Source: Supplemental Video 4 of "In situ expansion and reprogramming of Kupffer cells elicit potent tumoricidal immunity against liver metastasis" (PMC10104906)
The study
The authors inject mice intravenously with LPS-attenuated E. coli (ClearColi) carrying CRISPR/CasΦ plasmids, to edit genes in Kupffer cells (KCs, the resident macrophages of the liver), and test what this does to liver metastases.

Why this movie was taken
To watch KCs next to a metastatic tumor in a living, anaesthetised mouse after treatment with bacteria targeting Mafb and Maf, two transcription factor genes. The tumor comes from B16F10 melanoma cells expressing a green fluorescent protein (called GFP or ZsGreen), injected into the spleen. It is spinning disk confocal intravital imaging of the liver, shown as a single-panel 3D surface reconstruction: green, tumor; translucent purple, most likely KCs (the colour key and KC label are not given for this movie). Small multicoloured marks on some cells are not explained; they may be tracking lines. The day after treatment is not stated. Printed clock 0 to about 50 min 39 s; scale bar 50 µm. There is no untreated panel.

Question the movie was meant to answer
How do KCs and tumor cells behave relative to each other after the bacterial treatment?

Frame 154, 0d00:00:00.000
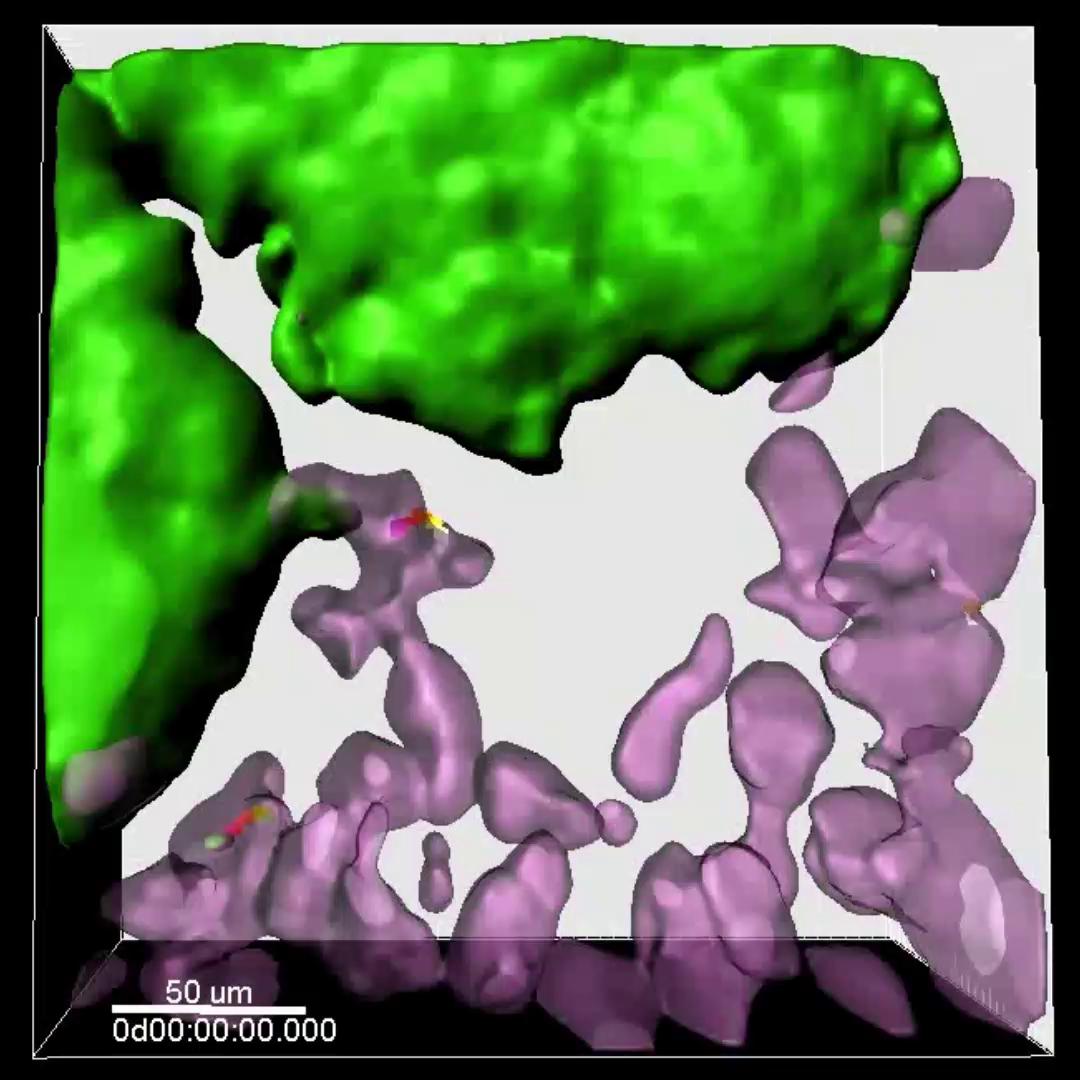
Kupffer cells (KCs), the translucent surfaces here, labelled for TIM4, are the liver's resident macrophages. They normally sit inside the sinusoids, anchored to the vessel wall, where they reach into the bloodstream to capture bacteria and can engulf arriving tumor cells. Their appetite for bacteria is what lets the injected ClearColi deliver the editing plasmids to them. In other macrophages, MafB and c-Maf restrain self-renewal (PMC11839195), and loss of MafB alone weakens uptake of apoptotic cells (PMC5700178), so how losing both alters KC number, motility or phagocytosis is not obvious. This movie tests only how the treated cells behave beside the tumor; it does not show that any particular cell was edited.

At the start, the melanoma has already grown into two large, continuous masses with lobed margins, well past the stage at which one macrophage could swallow it. Most KCs lie in the neighboring tissue as elongated or branched bodies, shapes that fit cells lodged in narrow sinusoids, although the surface rendering may fuse touching cells. A few reach the tumor edge. One branched KC overlaps a narrow ZsGreen/GFP-positive projection from the tumor, which shows through its body. That could be a KC wrapping or nibbling tumor material, or a tumor protrusion passing behind it; only its behavior over time can help separate these.

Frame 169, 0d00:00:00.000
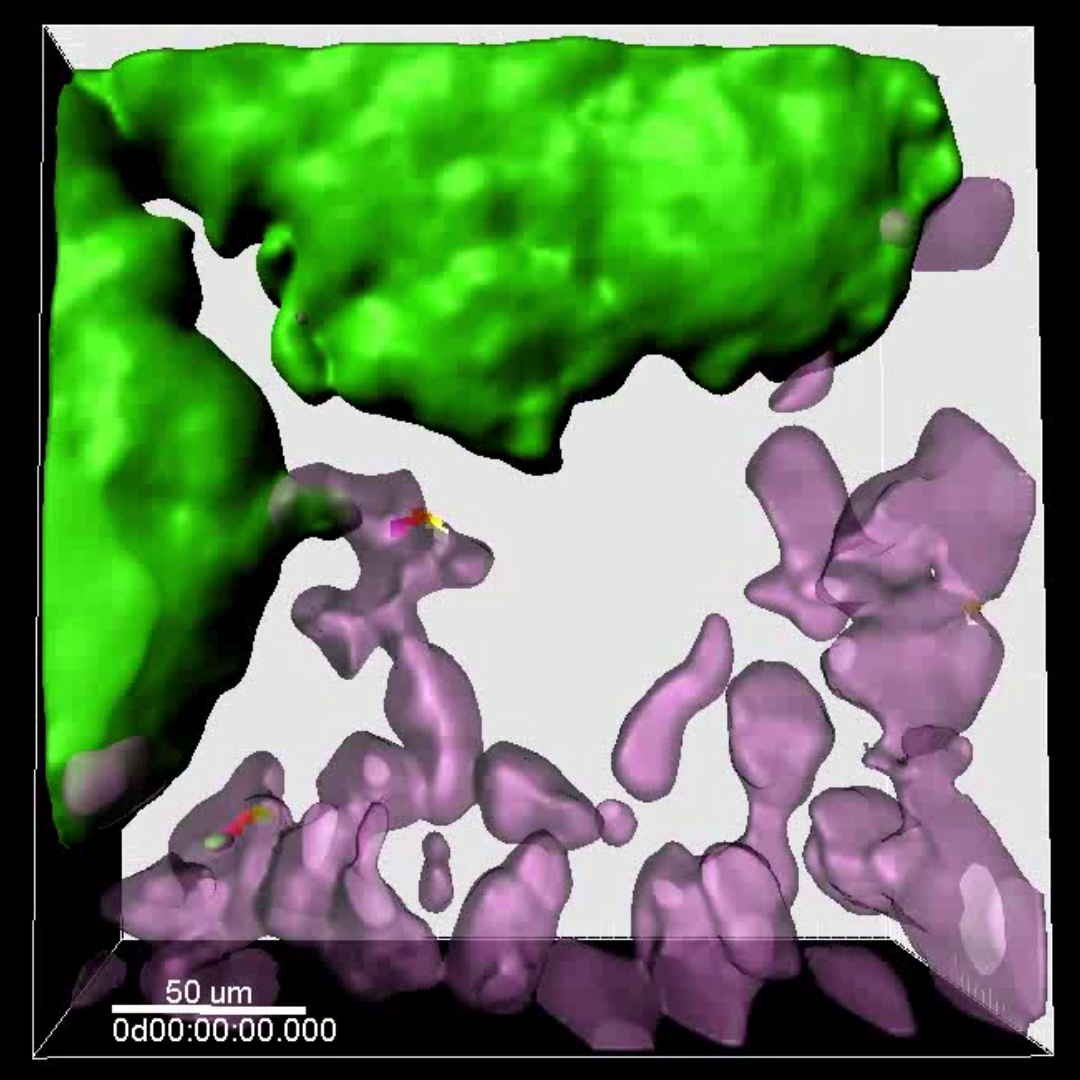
The Kupffer cells and melanoma do not visibly change here, because the clock stays at zero and the movie is holding on its first time point. No biological time has passed, so this stillness says nothing about whether the treated KCs are sessile or motile, and the branched KC overlapping the tumor projection remains as ambiguous as before.

The small multicoloured marks do offer a tentative expectation. If they are complete tracks drawn in advance, the two longer ones, including the one on that branched KC, span only about 15 µm, roughly a cell diameter or less. That would suit macrophages that shift locally and extend processes while staying lodged in their sinusoids, rather than cells migrating far toward the tumor. This is a guess until the clock runs.

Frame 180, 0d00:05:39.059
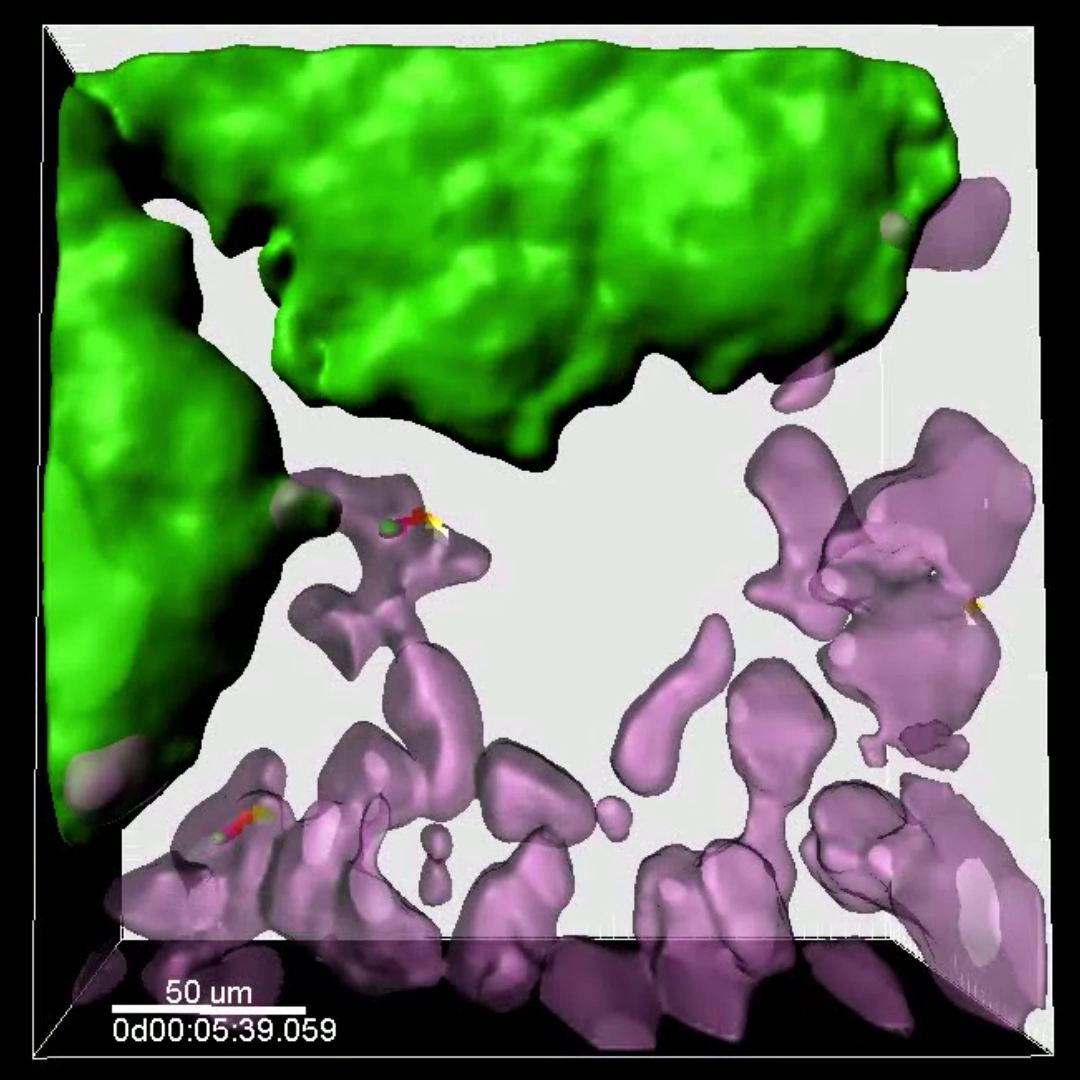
The branched Kupffer cell now appears to hold a piece of the tumor. The ZsGreen/GFP-positive projection that lay within its outline has shortened by about 5 µm, and a separate bead about 5 µm wide has appeared deeper in the cell. The simplest reading is that the KC pinched off the tip and drew it inward, a nibbling (trogocytosis-like) uptake driven by actin. The cut itself falls between two time points, so it was not seen. A thin neck dropping below the surface threshold, or debris already nearby, could look similar.

The bead sits at one end of the coloured track, and a smaller GFP-positive speck, reduced since the start, lies at the end of the other long track in a KC farther from the tumor. This corrects my earlier guess: the tracks probably follow tumor fragments, not KC bodies. The KCs themselves barely shift, suggesting that they work on the tumor from fixed positions. The large tumor masses keep their overall shape.

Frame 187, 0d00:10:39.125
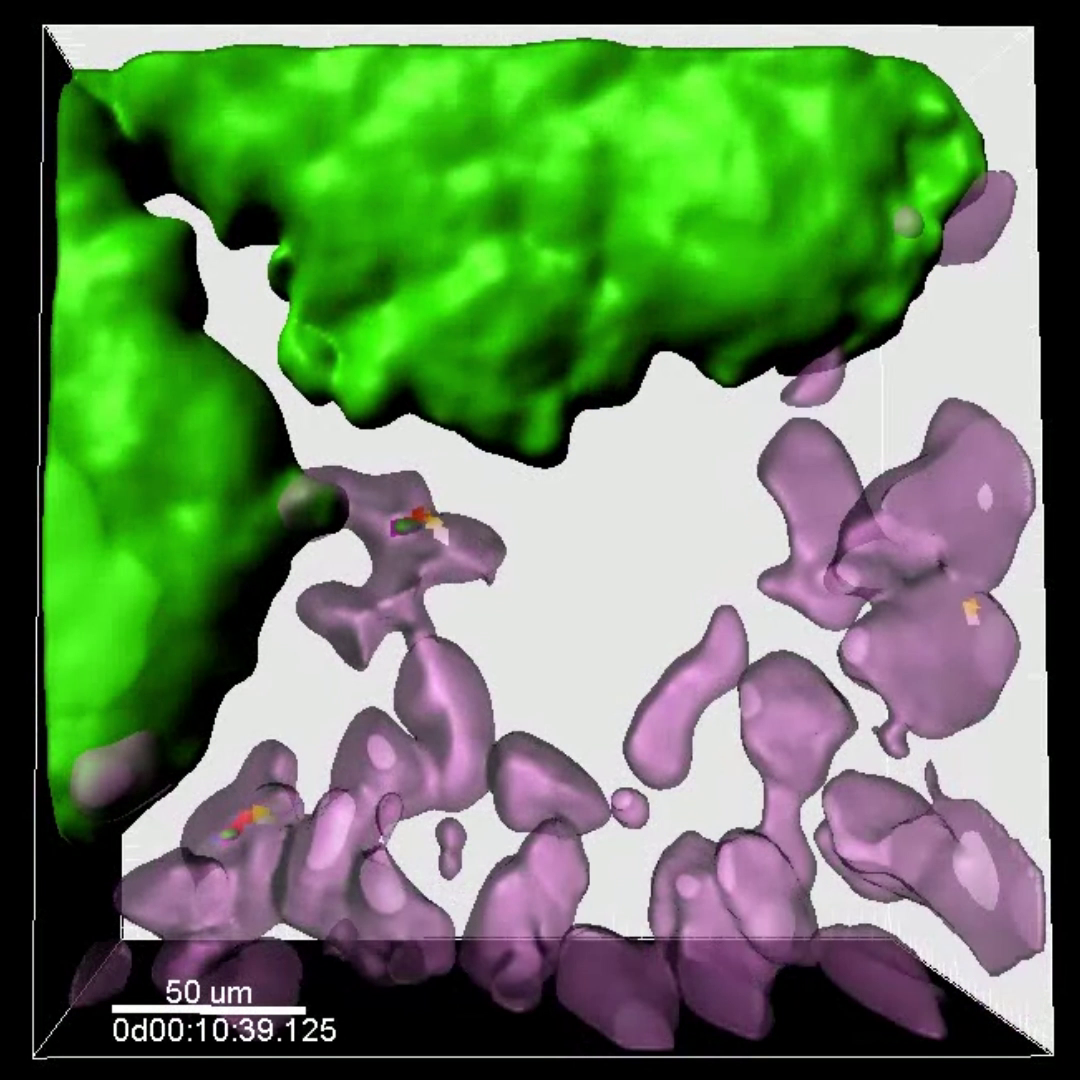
The Kupffer cells mostly hold position, and the fragment stays with its host. The ZsGreen/GFP-positive bead remains separate from the tumor projection for a second time point, which weakens the idea of a momentary break in a thin neck and favours a retained tumor piece, though not proof of its being inside the cell. The projection itself has not retracted further.

The bead, its host KC and many neighboring KCs all move about 3-5 µm in the same direction. That is best explained by tissue drift, so the tracks I linked to inward transport may largely record the liver shifting.

Beyond this drift, the KCs farthest from the bead-bearing cell change locally: a small lobe below one large KC disappears, and its neighbor's upper edge thins to a sliver. This could be process retraction or a slight change in depth. The upper tumor's margin becomes bumpier and bulges a few micrometers more toward an adjacent KC, without visible loss of tumor mass.

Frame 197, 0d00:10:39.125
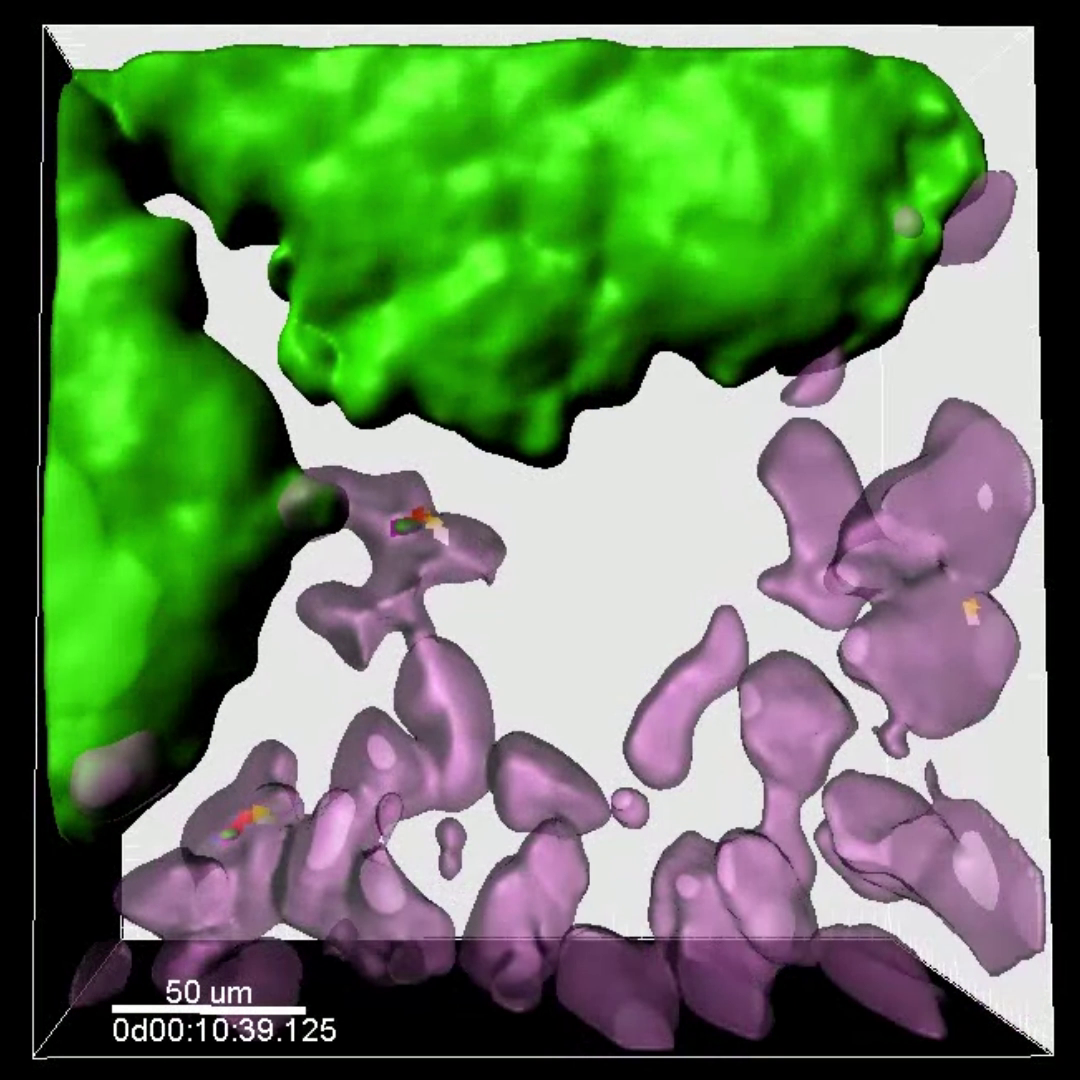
The Kupffer cells and melanoma show no change because the clock is still at 10 min 39 s. The movie is holding on one time point, so this does not count as further evidence that the GFP/ZsGreen-positive bead is being retained or that the KCs are sessile.

The later time points can test the uptake reading. A piece inside a KC should keep travelling with its host, whereas a thin tumor protrusion should reconnect with the main mass. Fading would be a weak guide if the reporter is ZsGreen: in tumor-cell lysates it lost little signal over 6 hours and held up fairly well in acid (PMC9384993), so a swallowed piece could stay bright in a maturing phagosome for the whole movie, and a quick loss of signal would more likely reflect depth or detection than digestion.

The short coloured mark on a large KC far from the bead-bearing cell has no visible tumor-positive piece beside it now, so if the marks follow fragments, that one is absent or below the surface threshold at this time.

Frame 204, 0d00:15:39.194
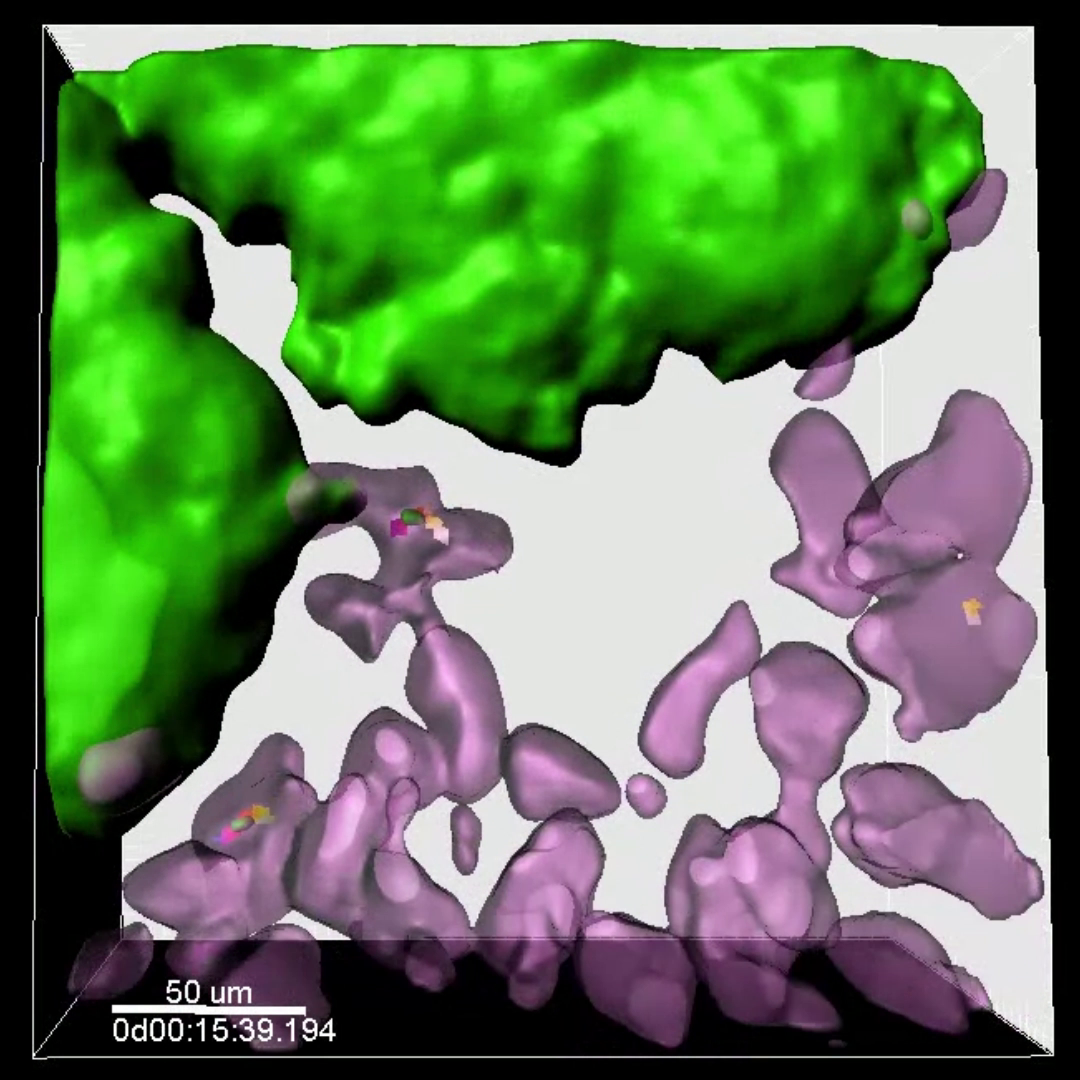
The tumor fragments stay with their host Kupffer cells, as a piece held in or tightly against a macrophage should. The ZsGreen/GFP-positive bead and its branched KC shift together by about 3 µm, and the smaller speck moves a similar distance with its own KC. Both advance along their coloured marks, so the marks do seem to follow fragments, but most neighboring KCs and the tumor margin move the same way. The movement is therefore mainly tissue drift, with no clear transport inside the cell. The bead shows no obvious shrinkage, consistent with early or slow digestion but not proof of uptake.

The tumor projection remains in contact with the branched KC and has not rejoined the bead. Farther away, one large KC's thin process becomes a short, broad stub, the neighboring sliver disappears, and two clustered KC surfaces merge. Process retraction and closer contact are possible, but changing depth or surface fusion could do the same. The tumor masses show no clear loss.

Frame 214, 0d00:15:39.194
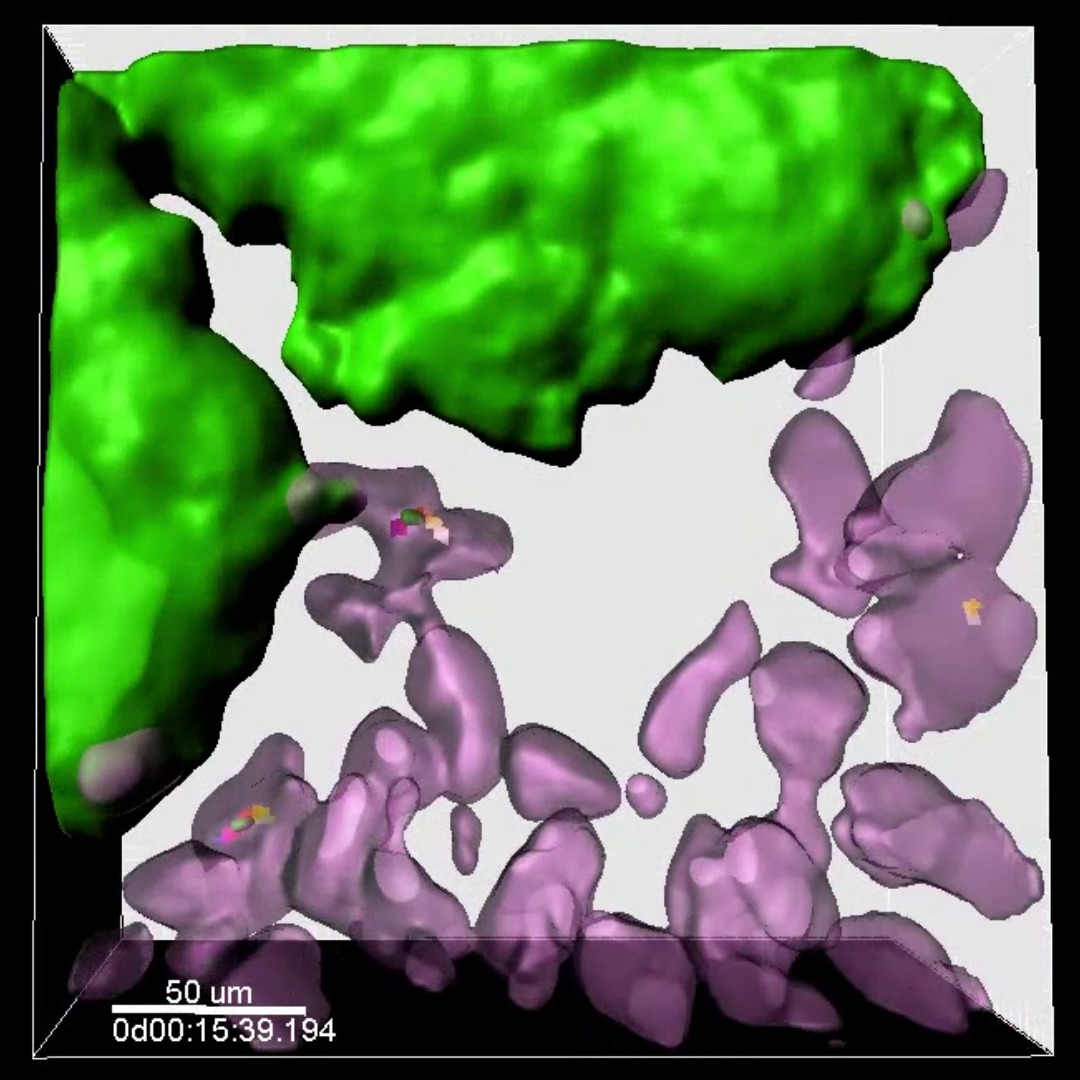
The Kupffer cells, the melanoma and both tumor-positive fragments are unchanged because the clock is held at 15 min 39 s. No biological time has passed, so this adds nothing on fragment retention, digestion or KC motility.

The roughly five-minute spacing of the time points limits what the movie can show. In other macrophages, closing a phagocytic cup takes only minutes, and processes can extend and withdraw just as fast, so a KC could complete a bite between two time points. Breakdown of swallowed cell material usually takes tens of minutes to hours, so the fates of the bead in the branched KC and the speck in the more distant KC should be easier to follow than the uptake itself. Two KCs carrying fragments at once, one of them away from the tumor edge, would fit repeated small-scale sampling of tumor debris, but this remains a guess.

